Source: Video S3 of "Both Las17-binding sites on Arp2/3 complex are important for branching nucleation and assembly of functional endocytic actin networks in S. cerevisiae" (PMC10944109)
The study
The authors mutate the two sites on budding yeast Arp2/3 complex, a nucleator of branched actin filaments, that bind the activator Las17 (yeast WASP). They test the mutants in purified-protein assays and in living yeast.

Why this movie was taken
It is a cell-free bead motility assay with Arp3-site mutants. Magnetic 3 µm beads coated with GST-Las17 (residues 281-633) sit between slide and coverslip in a mix of actin, 40 nM Arp2/3 complex, capping protein, cofilin, profilin, ATP and methylcellulose. Widefield fluorescence shows actin (10% OregonGreen 488-labelled) in greyscale; the beads themselves are not labelled. Three panels, left to right: wild-type (WT) complex, Arp3 R403D/K404D, Arp3 K363D. Images were taken every 70 s. Each panel has its own clock (apparently h:min:s), with different start times; the clocks do not all advance together, so compare panels by printed time. Display contrast may differ between panels or change over time; this is not stated. Scale bar 20 µm.

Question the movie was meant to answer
How do the actin around the beads and the movement of the beads compare between wild-type and Arp3-site mutant complexes over time?

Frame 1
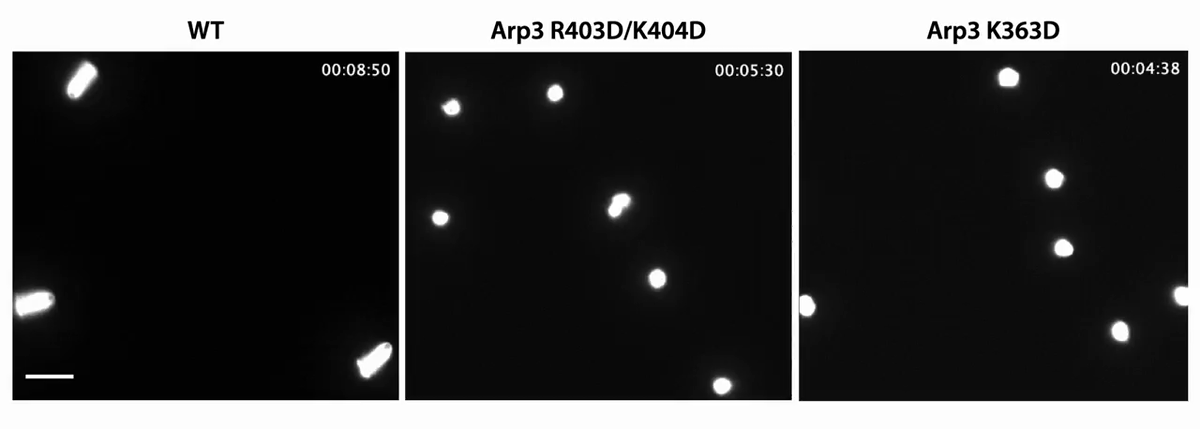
Las17 on each bead recruits and activates Arp2/3 complex, which binds the side of an existing filament and nucleates a branch. In reconstituted systems like this, profilin-bound actin feeds barbed ends near the bead, capping protein keeps branches short, and cofilin helps dismantle older network. New network inserted at the surface pushes older network outward; a closed shell builds up stress until it breaks symmetry, and one-sided growth then propels the bead ahead of a comet tail. The Arp3 substitutions replace basic residues with aspartate at one of the two Las17-binding sites, so the movie asks how much assembly and motility depend on contacts there.

Wild-type complex has already passed symmetry breaking at 8:50: each of the three actin networks is a tail roughly 15 µm long, and the small dark spot at one end is probably the unlabelled bead, excluding actin at the leading tip. Both mutants still nucleate actin at the bead, since compact, tailless actin surrounds the beads at 5:30 (R403D/K404D, including one touching pair) and 4:38 (K363D). These panels are minutes younger, so a delay cannot yet be separated from earlier sampling, and saturated signal prevents comparison of actin density.

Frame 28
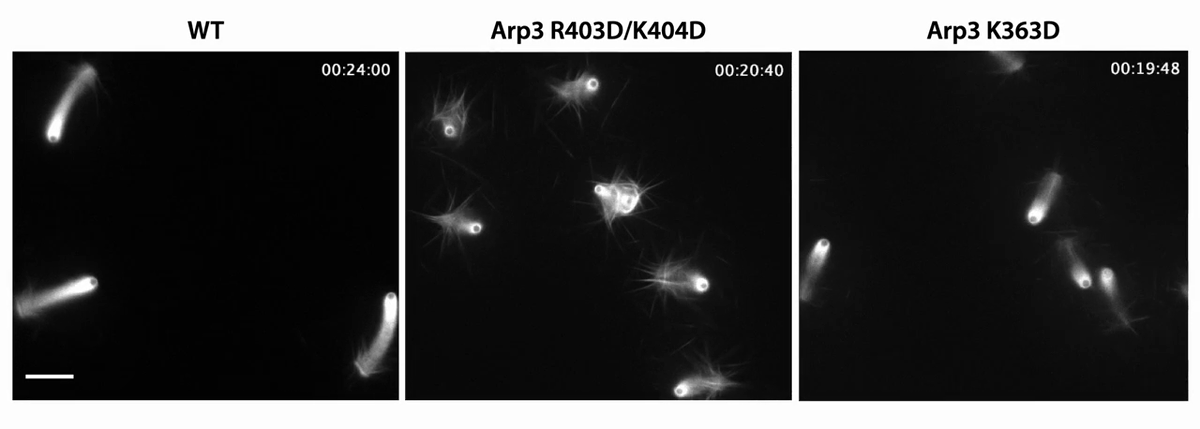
Both mutant complexes support symmetry breaking and propulsion, but R403D/K404D builds a poorly organised network. K363D already has compact tails at 9:18, not far short of WT at 8:50, so its earlier tailless shells mostly reflected earlier sampling. Its tails remain narrow, reaching roughly 22 µm or more at 19:48, against about 26 µm for WT at 18:10 and over 30 µm by 24:00. At this age any defect looks mild.

R403D/K404D beads have broken their shells by 10:10 and cover about 10–18 µm by 20:40, but shed a broad, diffuse network bristling with spikes that multiply. Beads without any Arp2/3 complex, in a companion movie, also grow radiating spikes and carry a bright actin rim, yet go nowhere. Spikes therefore need no branching, and the rim here does not by itself report it. Probably, weaker Las17 contact lowers branching frequency, so long filaments, some perhaps nucleated by Las17 itself as its polyproline region can do without Arp2/3 (PMC5026357), are bundled by methylcellulose. Such a loose network should confine and direct push less well. Tails fade distally, consistent with cofilin-assisted disassembly, but changing display contrast prevents comparison of actin density.

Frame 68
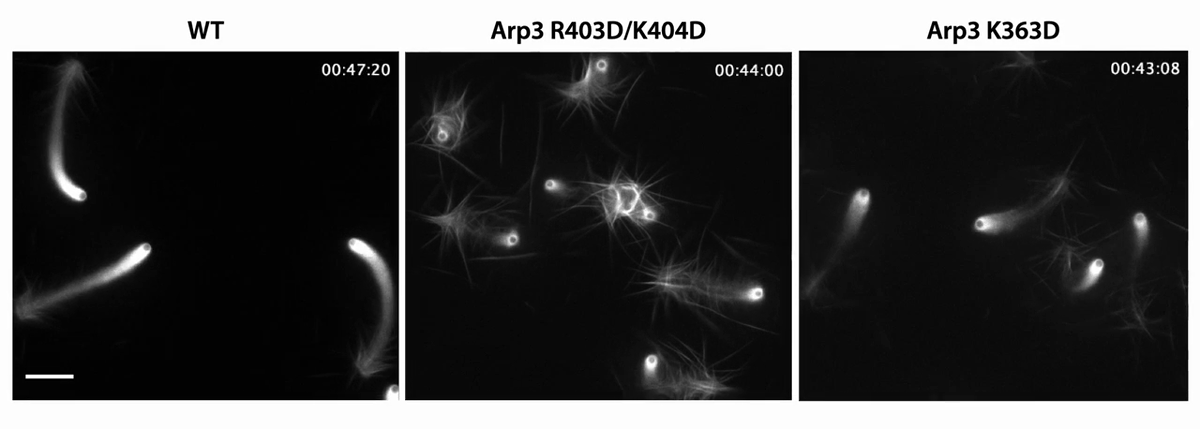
All three complexes keep propelling beads, but the mutants now differ in how reliably they do so. Over the same 23 min 20 s, each tracked wild-type bead travels about 27–31 µm, or 1.2–1.3 µm/min, and the longest tail approaches 60 µm. Its tip curves sharply, so the pushing network stays coherent while its force axis shifts.

Most K363D beads keep nearly this pace (paths of about 23–28 µm, 1.0–1.2 µm/min), though one turns back on itself. R403D/K404D beads range from about 4 µm, for one still caged in its spiky network, to about 24 µm. One leaves the bead cluster, trailing only faint actin.

Spikes are densest around R403D/K404D starting sites, but they also line the trail of its fastest bead, radiate from old K363D tail ends and, sparsely, from WT ones. Unbranched bundles probably grow where network is loose, and the R403/K404 mutation exaggerates this. Tails remain brightest at the bead, consistent with continued assembly there and disassembly behind. K363D's spikes suggest a mild network defect despite near-normal speed.

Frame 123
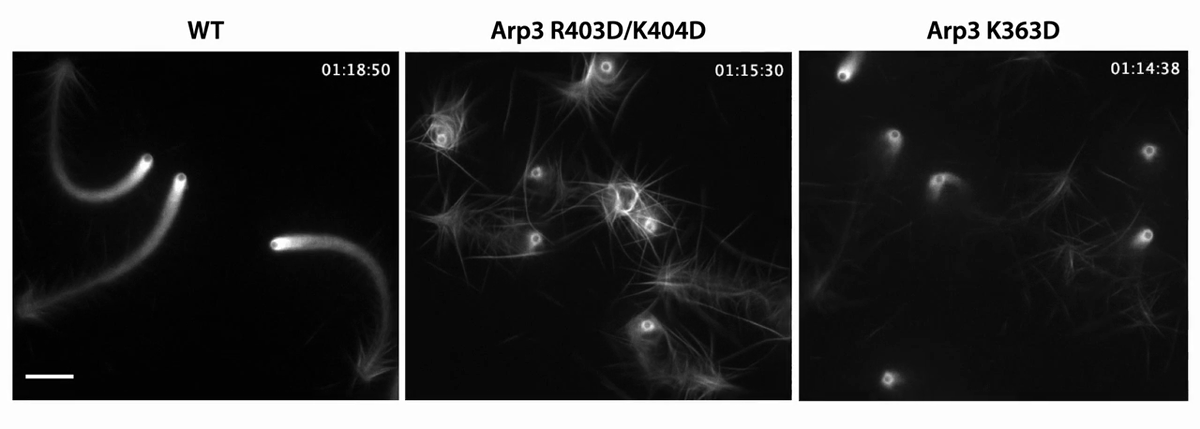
Wild-type complex sustains propulsion, whereas both mutants are losing tail building or speed. Over 31.5 min each tracked wild-type bead travels another 35 µm, about 1.1 µm/min, and its coherent tail can be traced, fading, to its origin about 93–95 µm back.

K363D beads already in view cover about 25–32 µm (0.8–1.0 µm/min), but two drop to about 0.6 µm/min in the last several minutes. They now carry only an actin ring and a short plume, and one ends in a tight hook. Tail mass thus falls before most of the speed, probably because fewer branches per micron leave a thin network that disassembles sooner.

Most R403D/K404D beads slow more. The bead that left the cluster stalls after about 8–10 µm, another creeps about 10 µm, and one curves about 19 µm, mostly early, while caged beads barely move. Yet the fastest bead keeps 0.8–1.0 µm/min until it leaves the field near 1:02–1:06, so the beads still in view overstate the failure. Actin rims the stalled beads, but beads without Arp2/3 complex, in a companion movie, carry such rims too. The rim therefore cannot show that branching continues; capture of actin by Las17 would also explain it.

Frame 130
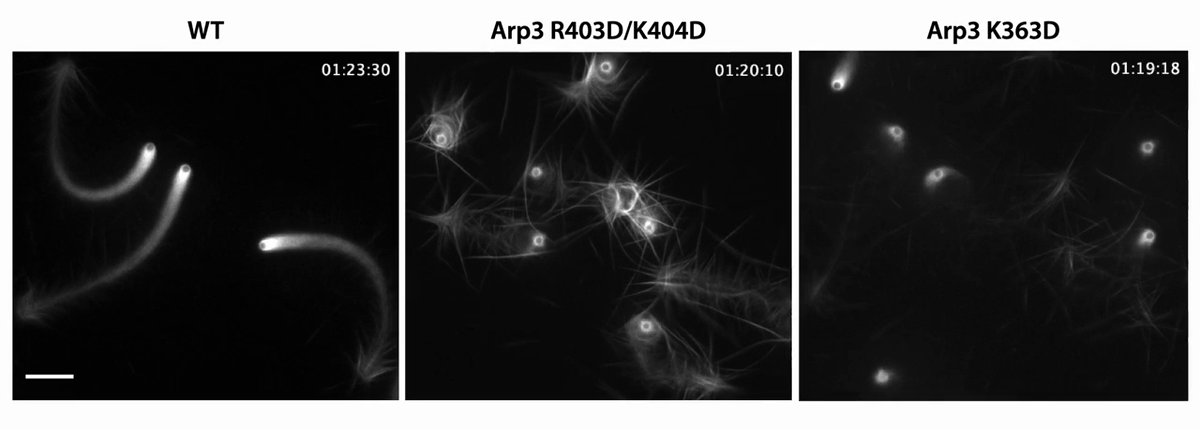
Wild-type complex keeps converting Las17-driven branching into steady thrust: each bead advances about 4–5 µm in 4 min 40 s, about 1 µm/min. The old tail stays in place while the bead moves away, so new network is being added behind the bead.

R403D/K404D beads are nearly stalled. Most barely shift, and the freest moves only about 1.5 µm, although actin still rims the beads and the spiky cages persist.

K363D slows further. Five beads with only rings or short plumes cover about 1–3 µm, whereas one with a substantial tail covers about 4.5 µm, matching wild type, so over this interval propulsion broadly goes with a retained tail. The moving bead also argues against complete exhaustion of actin in this chamber. Bead-to-bead differences in Las17 density or local actin supply could decide which beads sustain enough branching, but this is a short interval.

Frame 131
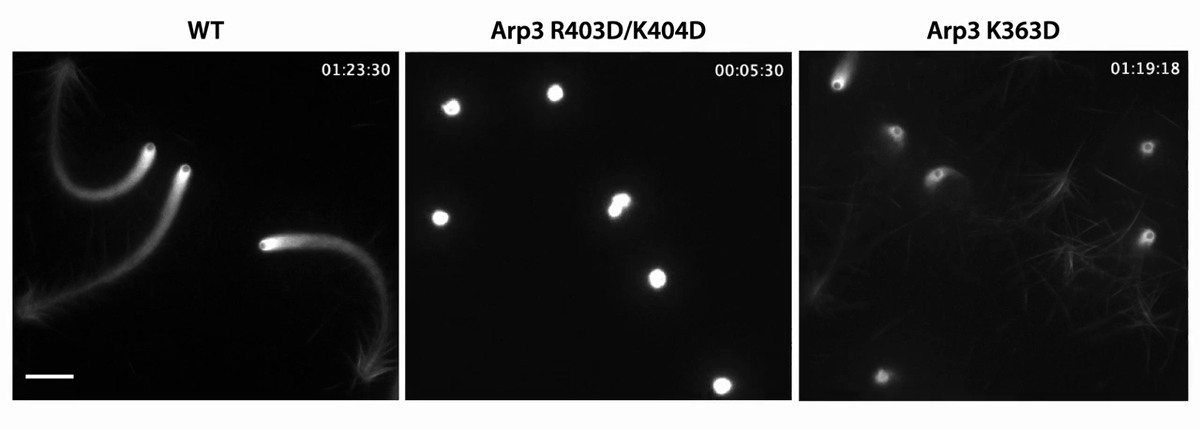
No new actin assembly or disassembly occurs here. The R403D/K404D sequence has returned to its 5:30 frame while the other two panels stay on the same time point, so its compact shells are the starting state, not a collapse of the spiky network.

Comparing R403D/K404D's start and end links spikes to early network, but not only to it. Most spiky asters at 1:20:10 lie at or near original bead sites, including sites beads have left, while further spikes line the roughly 50 µm trail of the bead that left the field. Bundles therefore probably grew from ruptured shells and also from loose network laid down behind moving beads. One shell already has a small bulge at 5:30, possibly incipient symmetry breaking.

Beads still in view end about 14–41 µm in a straight line from their likely origins after winding paths of about 17–58 µm, against paths of about 86–93 µm for wild type. The R403D/K404D mutant complex therefore starts assembly and breaks symmetry, but on most beads sustains directed propulsion poorly. Weaker Las17-driven branching is a plausible cause, which this movie cannot measure directly.

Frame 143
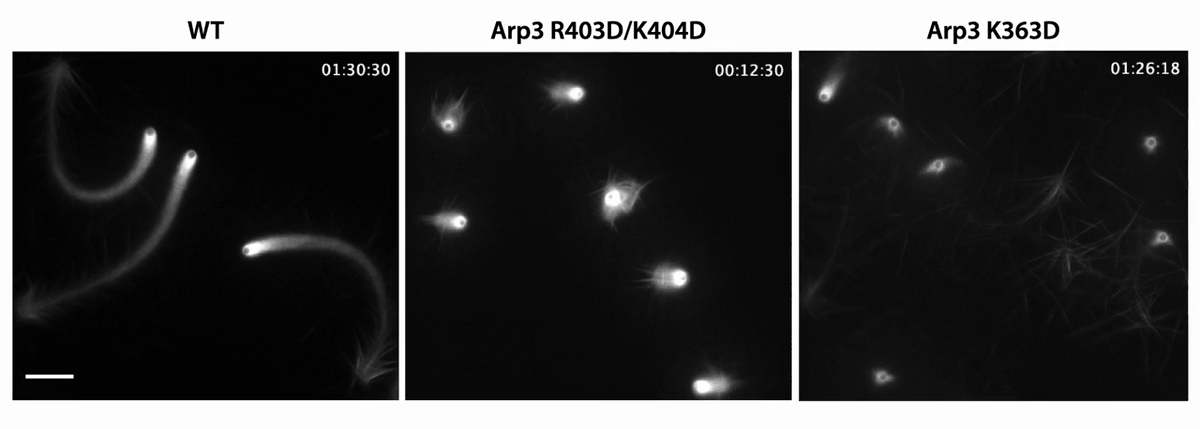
R403D/K404D complex builds enough actin to break symmetry and launch beads at roughly four-fifths of young wild-type speed, so its main defect is in keeping the push going. This replay of its early phase shows shells still mostly compact at 6:40 and opened at all sites by 9:00. Five single beads then lie about 6.5–9.5 µm from their 5:30 positions by 12:30, roughly 1.1 µm/min, whereas the touching pair barely moves inside its torn shell. Spikes appear as the shells open and lengthen behind the beads, which fits unbranched bundles growing from a loose, newly ruptured network.

The other two complexes run on from their late time points. Wild-type beads advance about 6.5–7.5 µm in 7 min. The tailed K363D bead covers about 7.5 µm, but another with only a short plume covers about 6 µm, while others move about 0–4 µm. That weakens the link between propulsion and a retained tail.

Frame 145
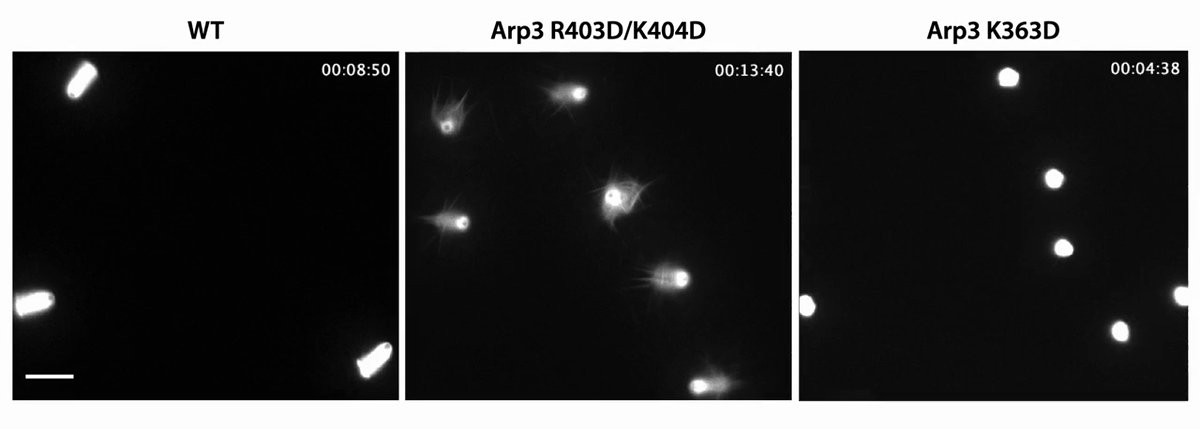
Over the one new interval, 12:30 to 13:40, R403D/K404D complex keeps early propulsion going: single beads advance about 1–2 µm in 70 s, near the measuring limit here but consistent with roughly 1 µm/min. The touching pair stays inside its torn shell, and spikes persist.

Wild-type and K363D return to their 8:50 and 4:38 starting states, so their compact actin is a replay, not collapse. Comparing each start with its end, wild-type tails run about 103–107 µm back to splayed ends near their original networks, and the beads themselves have travelled about 90–97 µm. That is 1.1–1.2 µm/min sustained for 82 min.

K363D leaves spiky asters within roughly 5–15 µm of five original shells, but largely lacks bright, continuous tails joining them to beads. Bundles therefore seem to arise from early networks in all three complexes and outlast K363D's branched tails. Probably K363D's sparser branches disassemble sooner, though unknown contrast settings could hide faint tails.

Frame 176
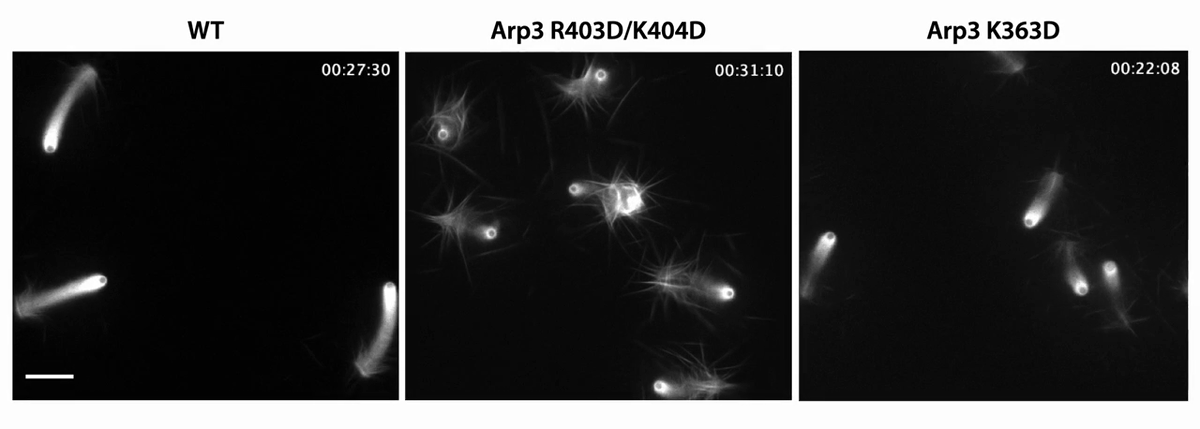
Wild-type complex keeps converting branching into coherent thrust. Over this replayed 18 min 40 s, each bead moves about 24–26 µm, or 1.3–1.4 µm/min, somewhat faster than its long-run average.

R403D/K404D is already slower and less uniform: single beads cover about 4–21 µm in 17.5 min (roughly 0.25–1.2 µm/min). The touching pair separates: one bead emerges from the torn shell by 19:30 and travels on a short, compact tail, so a trapped bead can still assemble a pushing network. Faint bundles also appear away from the bead-associated asters. Possibly they were shed, or less actin is consumed by branching, leaving more to polymerise elsewhere; this movie cannot distinguish these.

K363D shells have all become tails by 8:08, and four beads still in view shift about 18–30 µm by 22:08. Their speed is close to wild type's, but distal tails thin and fade while spikes appear at their old ends, so network weakening precedes the later loss of speed.

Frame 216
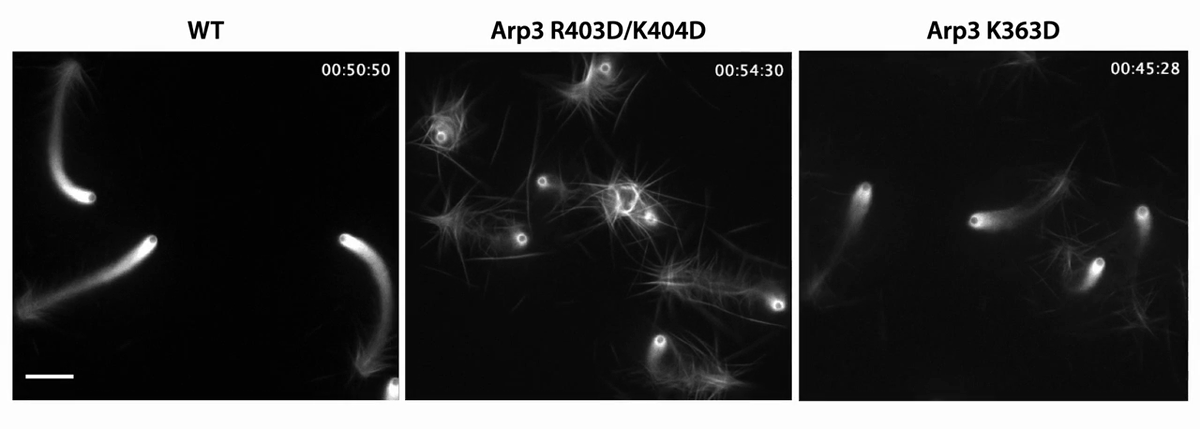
Wild-type complex keeps rebuilding a tight network behind each bead: the beads cover about 28–30 µm in 23 min 20 s (1.2–1.3 µm/min). One veers through a smooth bend while holding its pace, so uneven growth around its surface probably rotates the push without weakening it.

R403D/K404D beads diverge. Two follow paths of about 23 µm, close to wild-type speed, two cover about 14–15 µm, and two in or beside spiky networks move only about 1–4 µm net. The second bead of the touching pair pushes through its shell's edge between about 36 and 42 min and ends about 10 µm away, leaving two empty, ring-like shells. Those rings, which persist at 54:30, are therefore old actin rather than assembly at Las17. Confinement probably explains some of the slow motion, but freed beads trail only faint actin, fitting weak branching too.

K363D beads follow paths of about 21–27 µm. The one that doubles back is redirected rather than stalled, and its tail hooks, while the others' older tails thin toward spiky origins.

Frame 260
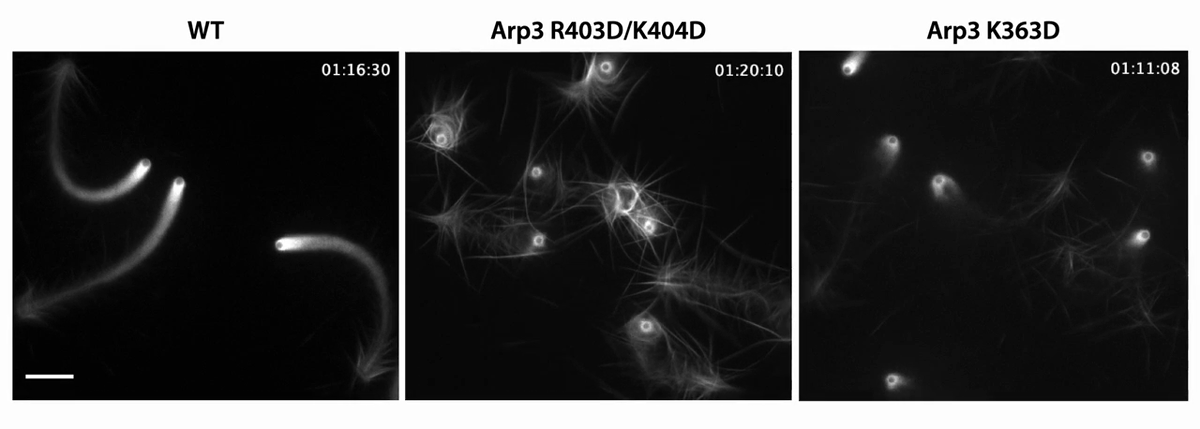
Wild-type complex holds its thrust, R403D/K404D runs down on most beads, and K363D loses its tails before most of its speed. Each wild-type bead advances about 28–29 µm in 25 min 40 s (1.1 µm/min), and its dimming older tail stays in place, consistent with assembly at the bead and slower turnover behind.

R403D/K404D beads staying in view move only about 1–9 µm. The fastest of these covers most of its distance in the first 8 min, then nearly stalls as its short plume shrinks to a ring, while the spiky bundles persist. One further bead is still moving at about 0.8 µm/min when it leaves the field near 1:02–1:06, so the run-down is not simultaneous.

The four K363D beads in view throughout still cover about 23–26 µm, although their plumes shorten and three become little more than rings. At least one slows progressively, from about 1.4 to 0.8 µm/min. Thus a small network at the surface can push for a while, and tail loss probably reports weakening branching or faster turnover before motion fails. A newly arrived bead with a bright tail shows that the chamber is not uniformly depleted of actin.

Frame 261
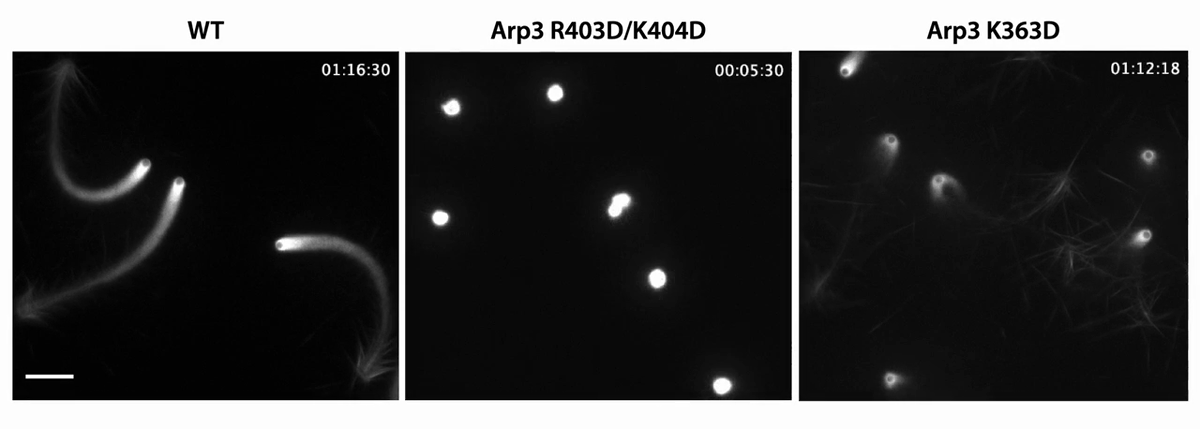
R403D/K404D complex shows no new assembly or collapse here: its sequence has restarted at the 5:30 shells, and the wild-type panel stays on the same time point. Set against 1:20:10, the restart supports the idea that many spiky bundles and the empty rings are remnants of early actin. The rings lie within a few µm of the touching pair's original shells, and an aster sits at the starting site of a single shell whose likely bead has moved on.

K363D alone advances, by 70 s. Its tailed bead moves roughly 1–1.5 µm, still near wild-type pace, whereas most beads with rings or short plumes shift by no more than about 1 µm, close to the measuring limit. Its old bundles stay as they were, as expected of structures that turn over slowly.

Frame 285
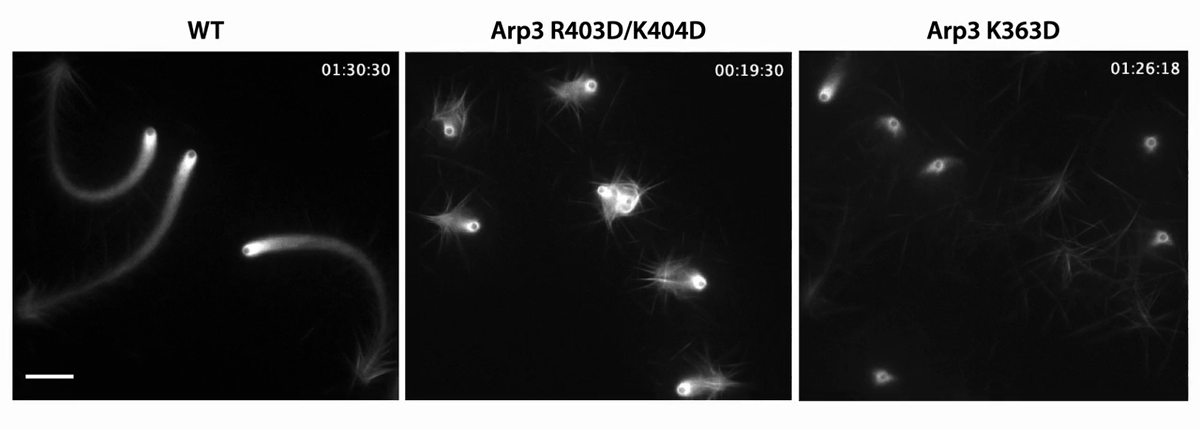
All three complexes still drive beads over these replayed 14 min, but mutant thrust is uneven. Wild-type beads each advance about 12–13 µm (0.9 µm/min), and the tailed K363D bead matches them.

Shells built by R403D/K404D complex rupture at different times. By 7:50 one single bead and the touching pair have opened, while others are still nearly closed. The early-breaking single bead covers about 7 µm by 12:30 but only 2 µm more by 19:30, held in a claw of bundles, whereas the other singles cover about 13–18 µm. Prompt symmetry breaking therefore does not guarantee lasting thrust; where the network tears and how bundles trap the bead probably matter too. One of the pair shifts to its shell's edge before emerging.

Most tail-poor K363D beads creep 3–7 µm, yet one barely moves for 7 min, then travels about 6 µm in the next 7. Slowing is therefore reversible, perhaps when a bead frees itself from old network, so weak branching is not its only likely cause.

